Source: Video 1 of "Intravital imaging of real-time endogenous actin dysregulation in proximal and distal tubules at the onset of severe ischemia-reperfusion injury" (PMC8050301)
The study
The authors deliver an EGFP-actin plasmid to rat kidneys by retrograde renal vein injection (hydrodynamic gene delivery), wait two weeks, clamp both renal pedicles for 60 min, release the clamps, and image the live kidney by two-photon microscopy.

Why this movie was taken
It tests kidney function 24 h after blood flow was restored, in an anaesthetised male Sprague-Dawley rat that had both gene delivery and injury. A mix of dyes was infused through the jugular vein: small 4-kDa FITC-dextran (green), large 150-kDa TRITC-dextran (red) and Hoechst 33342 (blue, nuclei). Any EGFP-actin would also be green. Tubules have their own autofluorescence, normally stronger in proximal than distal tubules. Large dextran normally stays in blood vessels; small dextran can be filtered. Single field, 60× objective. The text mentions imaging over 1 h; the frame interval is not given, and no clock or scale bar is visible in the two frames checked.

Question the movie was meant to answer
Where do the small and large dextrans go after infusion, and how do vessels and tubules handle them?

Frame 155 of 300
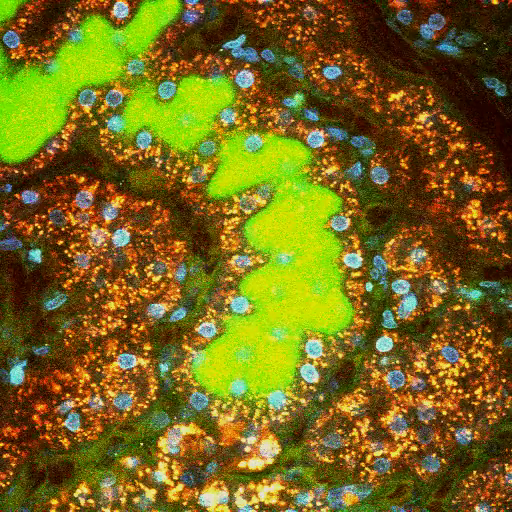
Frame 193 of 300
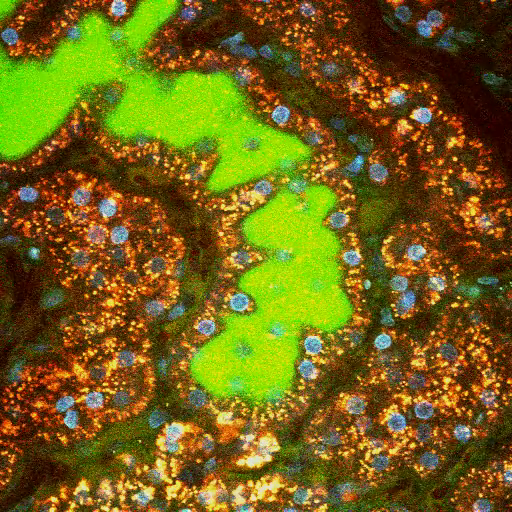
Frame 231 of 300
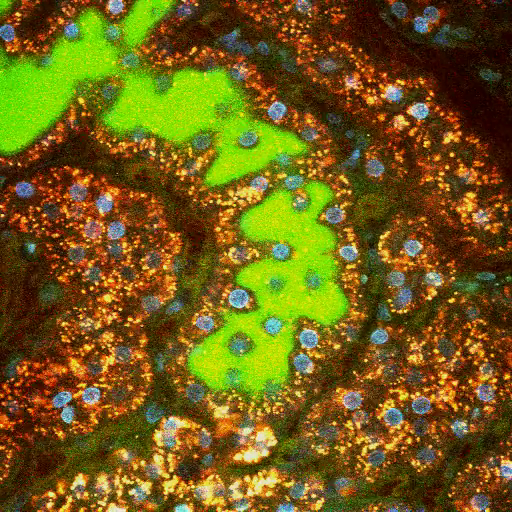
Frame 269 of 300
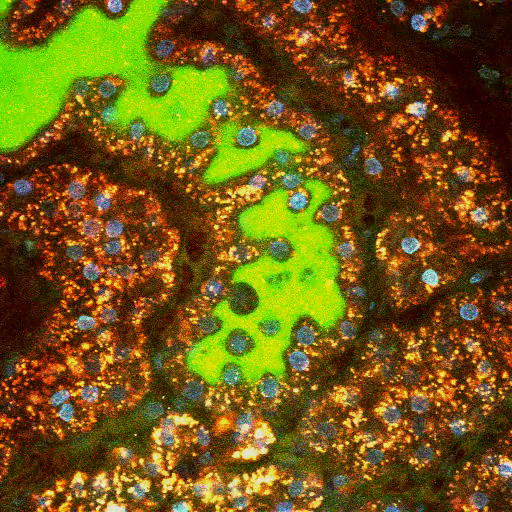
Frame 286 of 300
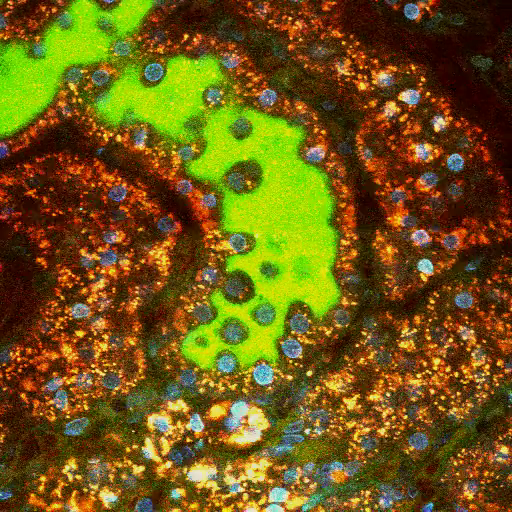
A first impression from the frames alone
Anchored epithelial cells progressively round up into the filtrate, each surrounded by dextran. Seen: nuclei first show faintly through the dye. They then gain dextran-free cytoplasmic halos, widen, and pinch the lumen into pockets. By my notes, the dye-filled area falls to about 70% of its early extent. Each cell is separately ringed by filtrate, so the wall has a hobnail surface. In the brief plane jump at frame 286, the upper lumen opens into a broad column, yet large dark domes still project from its left wall; no such domes were seen in the wide, smooth lumen of frames 1-26. Established: ischemic proximal cells can swell and bleb. Inference: sublethal cells may swell or round up during imaging while keeping their membranes sealed. The main rival is slow focal drift toward the tubule floor: the lumen went from smooth to scalloped at an obvious focus shift around frames 26-35, and neighbouring tubules also change late.

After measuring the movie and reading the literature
Injured kidney tubule cells bulge into the urine
In one injured rat kidney tubule, cell-lined bulges grew into the fluid space within minutes and the open area in the imaged slice fell by about a third; focus drift alone does not explain it, but whether each cell swelled or the tubule floor rose is unsettled.

What is missing comes first. This is one tubule in one animal, in one plane, without a z-stack, membrane label, viability dye or sham. Individual cell swelling is therefore an inference; the local change itself is seen.

Nuclei that first glow faintly through the dye gain dark halos, and the lumen breaks into pockets. In a window that follows the tissue, dye area falls from 23,291 px at frames 118-127 to 15,623 px at 289-299, or 67%.

The obvious worry is focus drift. Surrounding tissue offers a test, because its nuclei and granules mark the plane. The tissue slides about 40 px over the movie, and my first comparisons, limited to small shifts, misread this as a new plane. After registration, 4 of 4 neighbour tiles in frames 255-265 match a pre-dye group at 0.80-0.90, while the central lumen matches at 0.47, and at best 0.59 with any pre-dye group. Just after dye arrival it still matched at 0.95, and a pre-dye control gave 0.98. First and last frames match at 0.70-0.96 (blue) in neighbours but 0.32 in the lumen. Not every pair is so clear: frames 31-45 against 289-299 give 0.54 in the lumen and 0.46-0.82 in neighbours. Residual focus change may therefore inflate the effect, but rigid drift alone is unlikely.

Of ten lumen nuclei, three were essentially absent before dye and later bright, two were dim and brightened, and five were already bright in some earlier frames. The wall was scalloped by frames 31-45. Cells thus seem to enlarge an existing hobnail surface. Left-wall nuclei moved inwards by up to 3-4 px relative to granules, but right-wall nuclei did not; outer width was constant in plane. Sideways collapse is unlikely. A rising or flattening tubule floor remains a serious alternative, at about 25%.

That the cells are anchored, sealed or sublethally injured is untested. So is the cause: continuing injury, laser or Hoechst toxicity, and filtrate load all fit. Neighbouring tubules are cut through their walls, so they serve as plane markers, not as proof that other tubules did not swell.

The paper prints the end state in Fig. 5I without comment, and describes narrowing, blebs and sloughing in the first hour of reperfusion. Video 2 cannot test repetition. A review I opened lists blebbing among events already imaged in kidney. This is a real, undescribed example of a known kind of injury.

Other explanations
1. Local floor rise or vertical flattening of this tubule without change of each cell: about 25%. For: nuclei rise from below; right wall does not move inwards; 5 of 10 nuclei pre-exist. Against: left-wall nuclei move inwards; separate domes with dye between them. Needs a z-stack.

2. Rigid focal drift alone: about 5%. For: nuclei emerge from below; brief plane jumps at 11-13, 82-84, 286; neighbour match is 0.70-0.96, not 1; two pairs in a check separate poorly. Against: checks, first versus last frames and the pre-dye control. Residual drift probably adds to the measured size.

3. Free shed cells, casts or leukocytes: about 3%. Positions persist from frame to frame and nuclei resemble wall nuclei.

4. Stain or threshold effect: about 2%. Other nuclei were bright before dye; dye-free halos are a separate channel. Late green is slightly dimmer, a small possible bias in area.

Cause, separately: ongoing ischemic injury, laser/Hoechst toxicity and filtrate load cannot be told apart.

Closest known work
PMC8050301 (source, opened) is nearest: narrowed lumens, blebs and sloughing within an hour of reperfusion in the same injury model, and Fig. 5I pictures the end state here. Left as new: measured, minute-scale growth of domes at 24 h in one filtering tubule.
PMC8988037 (opened by passages): review listing surface blebbing and cell injury as already imaged in living kidney, citing Tanner 2005 and Ashworth 2007, which I did not open and which may hold closer cases.
PMC12996993 (opened by passages): fixed rat kidneys after clamp ischemia; discusses the older tubular cell swelling hypothesis; no live imaging.
PMC13463605 and PMC12128961: search openings only; allograft biopsies and cisplatin microcirculation.

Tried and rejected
Correlations limited to 4-5 px shifts and the PCA 'z trajectory' with its area regression mistook XY drift of about 40 px for a new plane; discarded after the 40-px search. That regression also could not separate time (R2 0.98) from its supposed z (R2 0.95). Unregistered nucleus traces were replaced by registered ones. Radial dome profiles were unregistered, so no dome diameter is claimed. Frame 286 is not used as evidence. A comparison with 'neighbours that do not swell' was dropped: the neighbours are cut mostly through their walls and show no dye-filled lumen, so their own lumen change cannot be judged.

